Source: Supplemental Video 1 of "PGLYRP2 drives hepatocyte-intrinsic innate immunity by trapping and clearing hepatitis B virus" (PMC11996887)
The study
The authors ask how PGLYRP2, a protein made mainly by hepatocytes, interacts with HBV DNA and capsids. One part tests a purified, DsRed-tagged fragment (its intrinsically disordered region plus residues 209–377), which forms membraneless condensates, mixed with FAM-labelled HBV enhancer II DNA (FAM–Enh II).

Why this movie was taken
It is the fluorescence recovery after photobleaching (FRAP) test of the DNA within these condensates. Green should be FAM–Enh II; no separate DsRed channel is evident in the two frames seen. Methods: confocal, 60x water objective, 488 nm; 25 pre-bleach images; one 60 ms bleach of a circle 2.9 µm across; then 4 frames per second for 60 s. The printed clock runs from 00:00.00 to 04:53.79 (apparently min:s), longer than the stated 60 s, so timing is uncertain. One panel, no scale bar seen. The caption gives only the video number, and neither it nor any label says what the individual green objects are.

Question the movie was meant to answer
How does the green DNA signal in the bleached region change over time after photobleaching?

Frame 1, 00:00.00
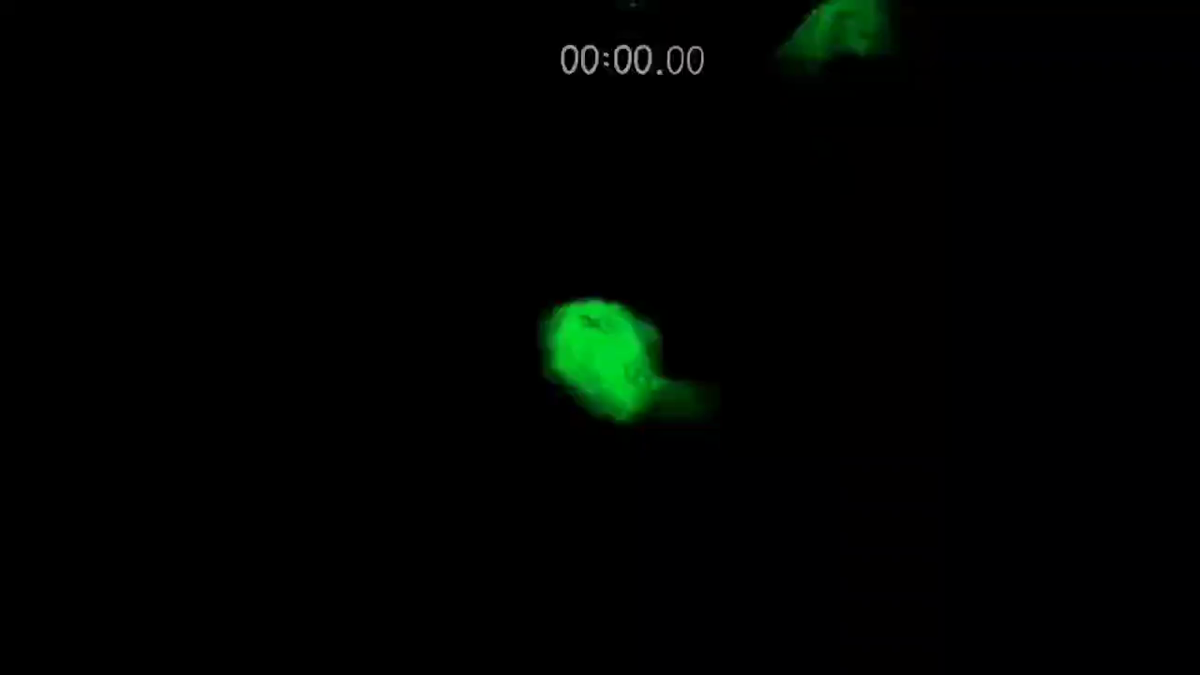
The filmed system is a purified mixture without living cells: a PGLYRP2 fragment, carrying its disordered region and residues 209–377, and FAM-labelled enhancer II DNA from HBV. Disordered regions commonly condense through many weak, reversible contacts, and a negatively charged DNA chain can bridge several protein molecules. Here the protein probably holds the DNA this way, though only the DNA's FAM signal is evident, so the protein must be inferred.

The bleach will destroy FAM in a small circle without removing the DNA. Signal can then return only if unbleached DNA moves in from the rest of the condensate or from the surrounding solution; tightly held DNA would leave the spot dark.

At this moment the DNA is strongly concentrated in one body, presumably a condensate, while the solution around it is almost dark, leaving little visible free DNA to supply recovery. A fainter lobe adjoins it, perhaps holding less DNA or lying out of focus, and a second body sits at the field's edge. The uneven outline is not that of a fully relaxed droplet, and could reflect a gel-like material, incomplete fusion or surface contact. A small dim patch inside may be a DNA-poor pocket; no clear bleached circle is visible, so this is probably the pre-bleach state.

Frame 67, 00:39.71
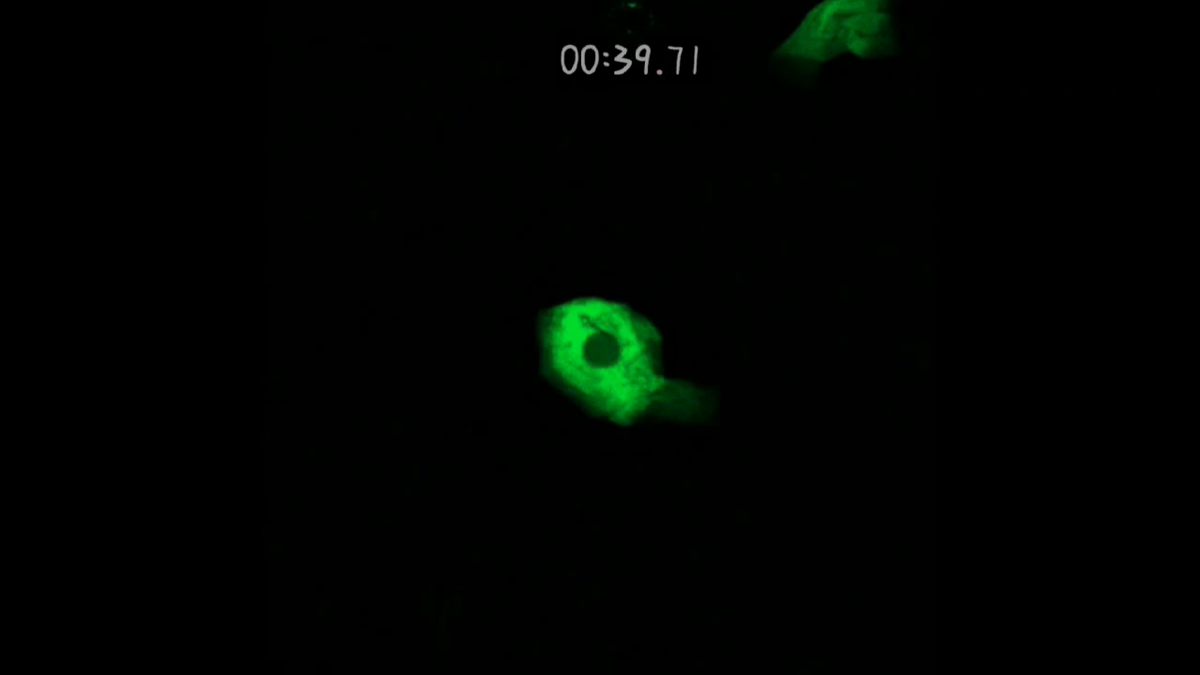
The bleach has now destroyed the FAM in a circle within the condensate, and DNA from the surrounding material has not visibly replaced it. The circle is faint by 00:06.61, deeper by 00:13.28 and fully dark by 00:19.87. A single 60 ms pulse would not darken it in steps, so the bleach was probably repeated or extended, or the clock or video encoding misrepresents its timing.

From then to 00:39.71 the circle stays about equally dark and its rim stays sharp. Mobile DNA would blur that rim from outside inward, and the condensate, about three bleach widths across, still holds plenty of unbleached DNA to supply it. The enhancer DNA therefore appears largely immobile over these 20 clock seconds, perhaps tied by many protein contacts or entangled in a dense network. The dark streaks and angular outline also hold their places, which fits the gel-like reading better than a freely flowing liquid. Slower exchange remains possible.

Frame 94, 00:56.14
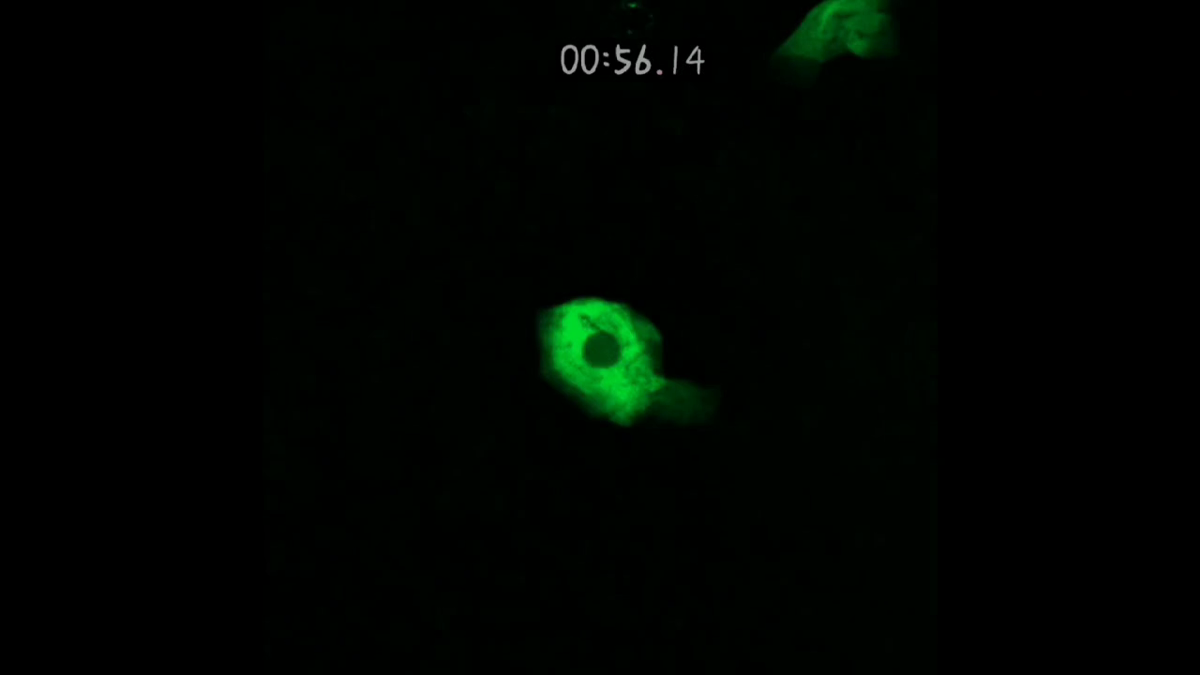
The enhancer DNA still shows no visible exchange: from 00:39.71 to 00:56.14 the bleached circle stays equally dark and its edge equally sharp. The unbleached material around it keeps its brightness, so general fading during imaging is unlikely to be hiding a recovery. The faint glow left inside the circle is steady too, so it probably comes from FAM that escaped the bleach, perhaps above or below the focal plane, rather than from DNA arriving.

The spot has now been fully dark for about 36 clock seconds. If the clock is right and the circle is 2.9 µm wide, most of the DNA must diffuse more slowly than roughly 0.01 µm² per second, whereas free short DNA in water would cross that distance in about a second or less. This strengthens the case for DNA held in a dense, long-lived network, though the movie cannot separate strong protein binding from entanglement or solid-like aggregation.

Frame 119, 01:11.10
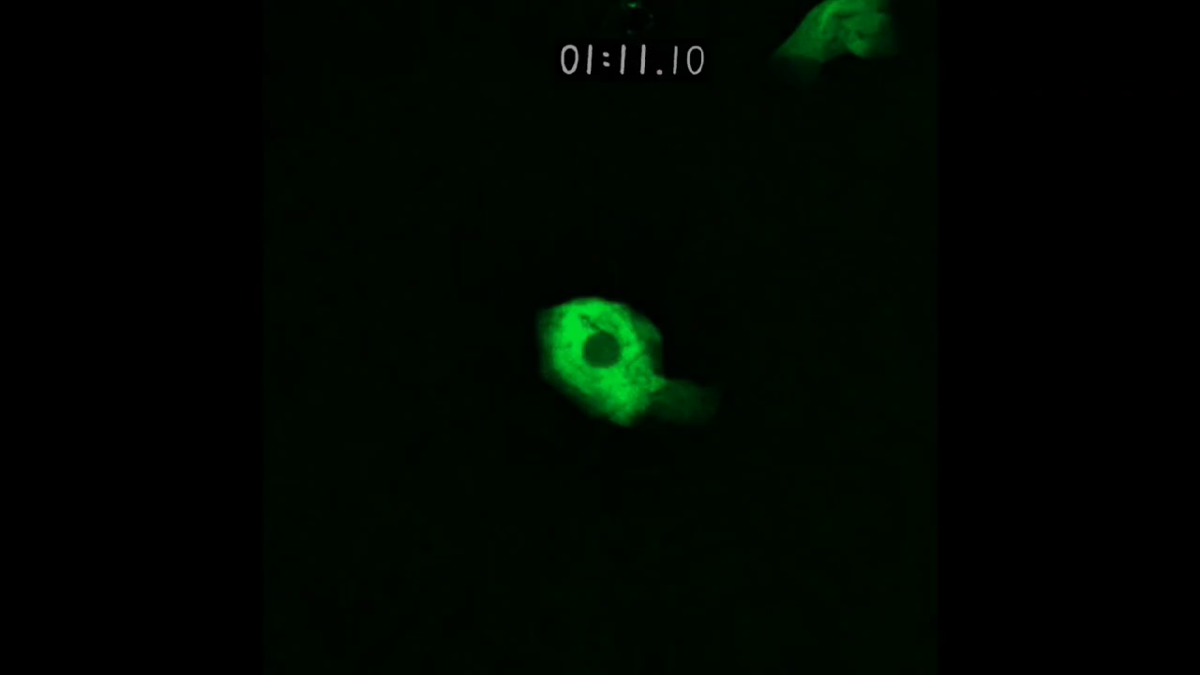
The enhancer DNA still shows no visible exchange. From 00:56.14 to 01:11.10 the bleached circle keeps its depth and sharp rim, so the spot has now stayed dark for about 51 clock seconds. If the clock is right, that is most of the planned 60 s recovery period, and any mobile share of the DNA must be too small or too slow to see by eye.

The condensate does not visibly flow or relax either: the dark streak beside the circle, the angular outline and the boundary with the dimmer lobe all hold their places. If that lobe is dimmer because it holds less DNA, rather than because it lies out of focus, DNA is not evening out across their contact, which would fit the same arrested network. The solution has begun to brighten slightly, without a halo around the condensate. A display shift could do this. Slow release of DNA could too: free short DNA would spread across the roughly 50 µm field within seconds to tens of seconds, so the missing halo does not exclude it.

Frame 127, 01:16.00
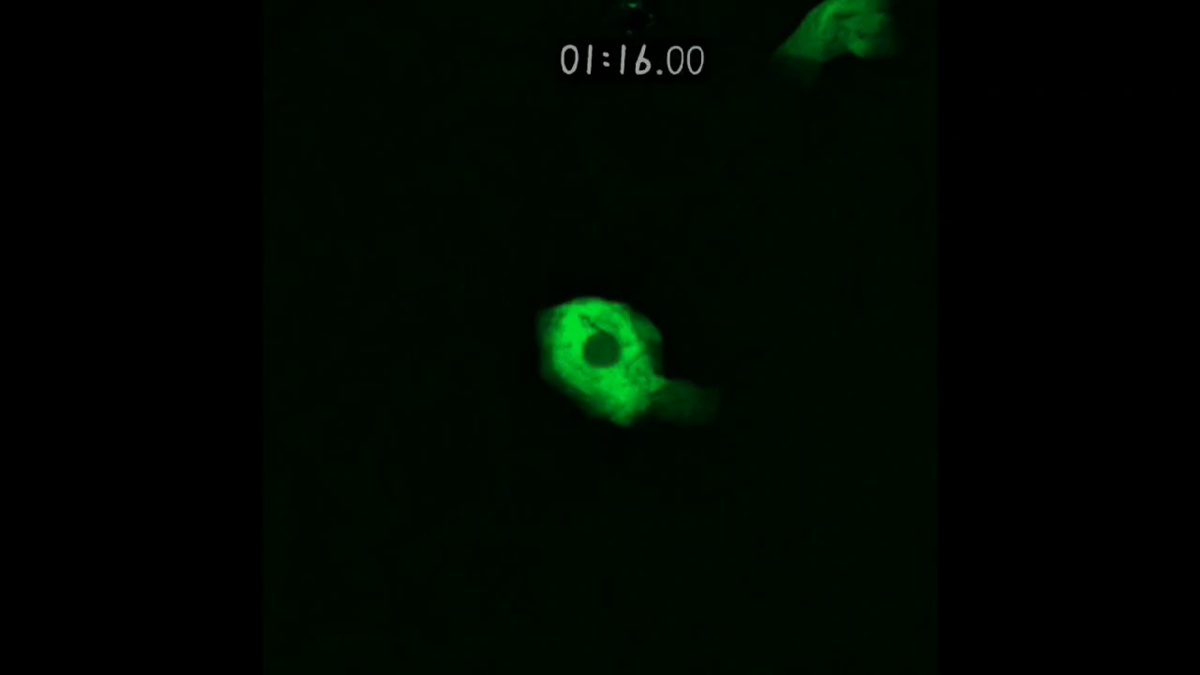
The enhancer DNA did not visibly move over these five clock seconds: the bleached circle keeps its depth and sharp rim, now about 56 clock seconds after it became fully dark. The surrounding solution brightens by one further small, even step, which alone cannot tell a display change from a trace of released DNA.

One alternative is that the intense bleaching light itself crosslinked DNA and protein and so froze the spot. The second body at the field's edge, which lies well away from the bleached circle, argues against light damage as the whole explanation: its folded, uneven interior and irregular outline also fail to round up or smooth out. The material therefore probably was already arrested before the bleach, although local crosslinking could still add to the DNA's immobility within the circle.

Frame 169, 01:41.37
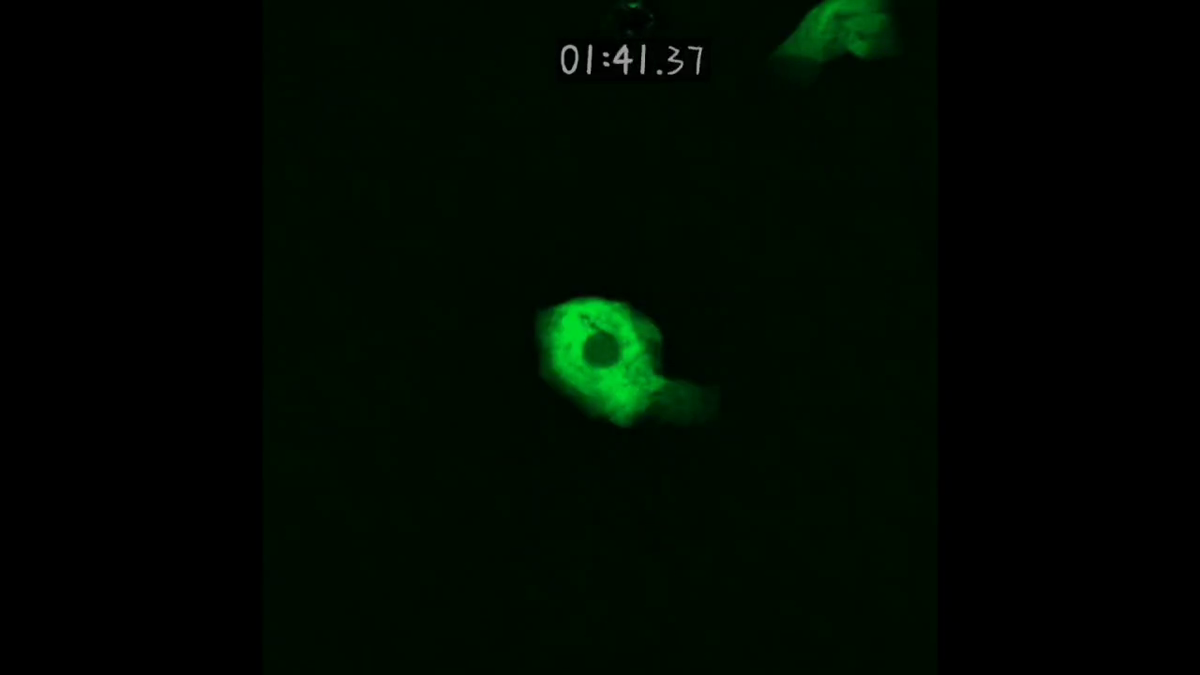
Most of the enhancer DNA stays in place through another 25 clock seconds. The whole preparation brightens slightly, but the bleached circle gains no more than unbleached material of similar brightness, and no brighter rim creeps inward, about 81 clock seconds after it became fully dark. If the clock is right, this already exceeds the planned 60 s recovery period and lowers the rough limit on diffusion for most of the DNA to about 0.005 µm² per second. Because the circle does not gain on its surroundings, there is no sign of FAM recovering from a temporary dark state or of DNA arriving from above or below.

Immobile DNA need not mean immobile protein. In HP1α condensates, for example, DNA of about 3 kilobases stays nearly fixed for an hour while the protein exchanges within seconds (PMC7932698). PGLYRP2 fragments could likewise unbind and rebind here while many simultaneous contacts hold each DNA chain. The unchanged outlines of both bodies are also compatible with a solid-like aggregate, and without a protein signal the movie cannot decide between them.

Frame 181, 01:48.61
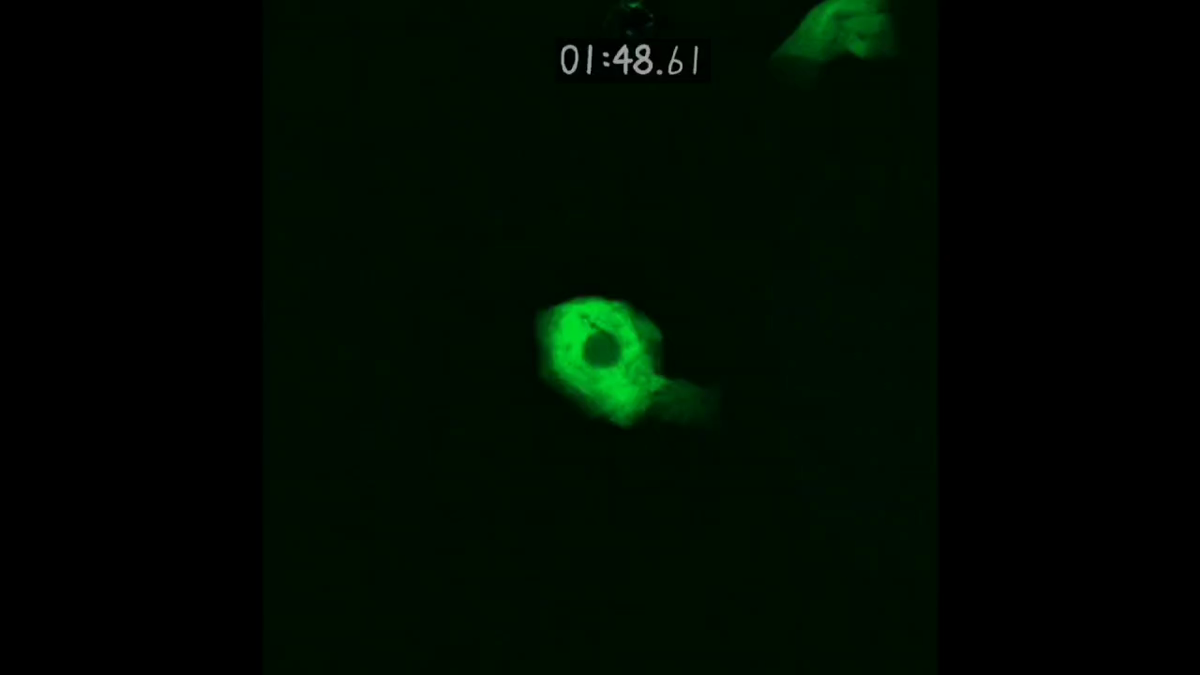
Most of the enhancer DNA again shows no clear exchange over these seven clock seconds: the bleached circle lightens by a small step, about 89 clock seconds after it became fully dark, but stays far below its surroundings with a distinct rim. The narrow dark streak beside it keeps its place but loses contrast and looks partly filled compared with just after the bleach. It was never bleached and is much thinner than the circle, so short-range DNA movement could fill it first; a slight change of focus, bringing another layer into view, would look the same. Local immobility is therefore less certain than immobility across the whole spot.

In infected hepatocytes, enhancer II binds liver transcription factors such as HNF4 and C/EBP that drive HBV core promoter activity (PMC6265984). DNA held this tightly might be less available to them, but that is a guess: this purified mixture contains no transcription machinery, and slow DNA movement alone does not show that other proteins are kept out.

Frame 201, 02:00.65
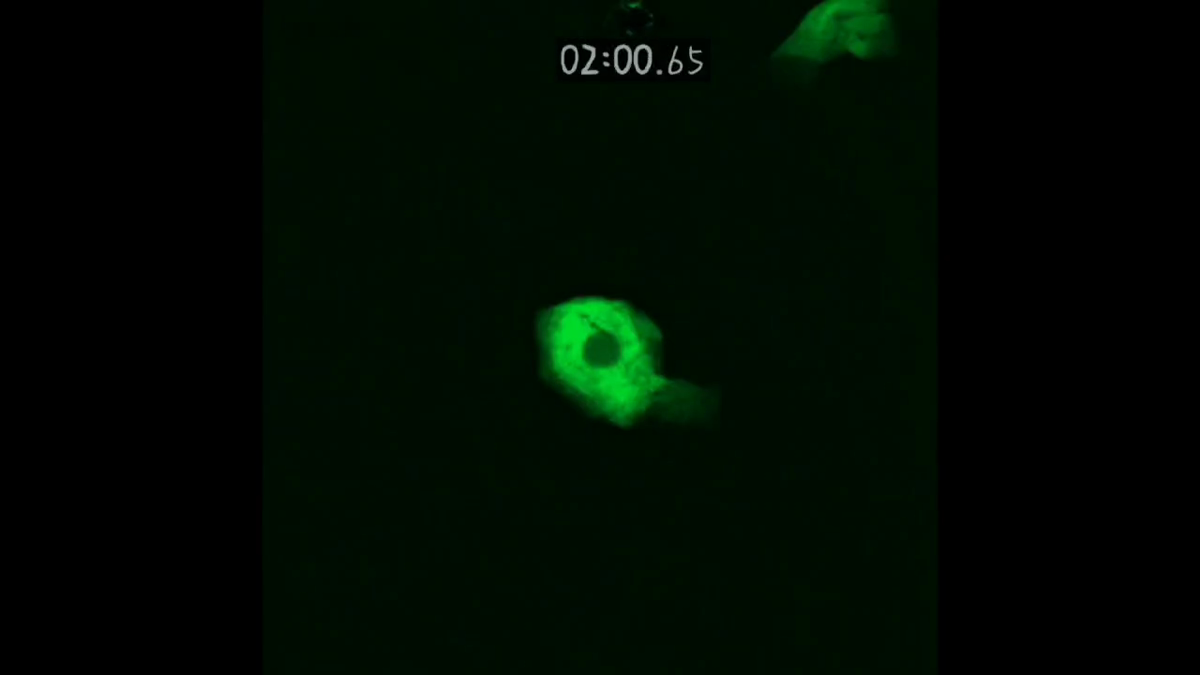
The enhancer DNA remains locked in place over these 12 clock seconds. The bleached circle keeps its depth and sharp rim about 101 clock seconds after it became fully dark, and the FAM signal in the surrounding condensate stays steady.

The long wait can also be read in terms of binding. If unbinding from the protein limits exchange, most DNA chains must stay bound for well over 100 clock seconds, assuming the clock is right. Each single contact could still be brief: a chain leaves only when all its contacts let go at nearly the same time, and a freed chain in such dense material would probably be caught again nearby. That would hold DNA for long periods without any one strong bond, but entanglement or solid-like aggregation would look the same here. A version with shorter DNA or added salt, which weakens charge-based contacts, could help separate these.

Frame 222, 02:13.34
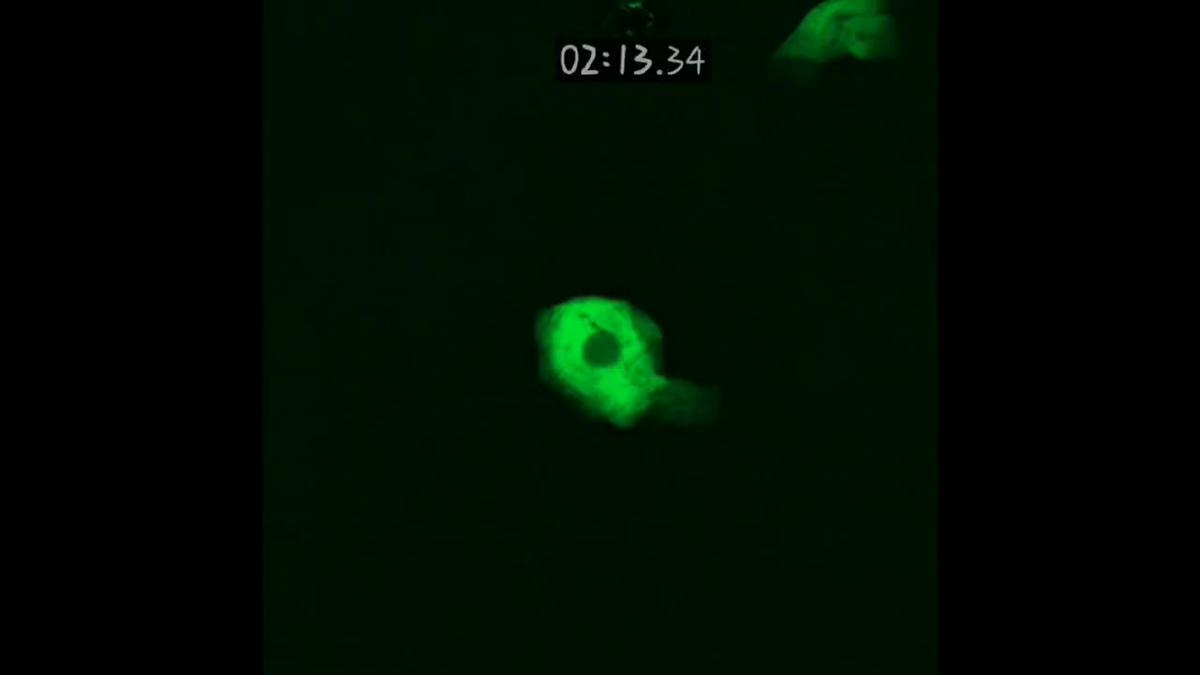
Most of the enhancer DNA stays in place over these 13 clock seconds: the bleached circle keeps its depth relative to its surroundings about 113 clock seconds after it became fully dark. The solution, nearly black at the start, is now clearly brighter. The straight-edged patches in it are video encoding, but the overall rise is sustained and could reflect either a changing display or a little free DNA.

The length of the DNA bears on why it stays put. In other work, enhancer II is usually mapped to roughly 100 to 150 base pairs, about as long as the stretch over which double-stranded DNA stays stiff. If the labelled piece is that short, it behaves more like a rod than a flexible chain, and knotting among DNA chains becomes a weaker explanation than the earlier notes allowed. In HP1α condensates, 147-base-pair DNA gives droplets that merge and round up within about a second, whereas 9-kilobase DNA arrests them (PMC7932698). Short DNA alone would therefore not explain so rigid a body; many protein contacts along each rod, or trapping in a solid-like protein mesh, look more likely. The length actually used is not given here, so this remains a guess.

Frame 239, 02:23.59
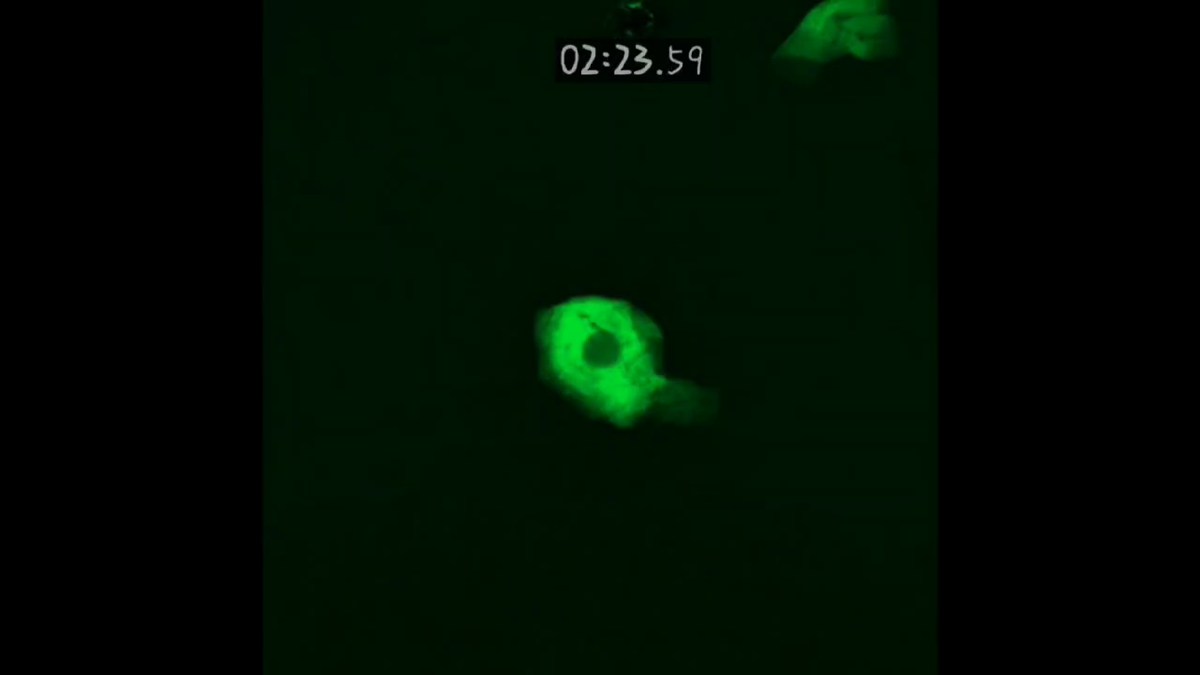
Most of the enhancer DNA stays in place for another 10 clock seconds: the bleached circle lightens only slightly and shows no inward filling about 124 clock seconds after it became fully dark. The solution continues its slow, even brightening, which neither shows nor excludes a little DNA leaving the condensate.

The age of the condensate may matter here. Other proteins with disordered regions, such as FUS, can form fluid droplets that harden over minutes to hours as weak contacts become longer-lived. This mixture may have passed through such a stage before filming, or DNA may have driven it straight into a gel or aggregate. The movie begins too late to tell these apart. Bleaching newly mixed and older condensates side by side could show whether DNA is held from the start or becomes trapped with time.

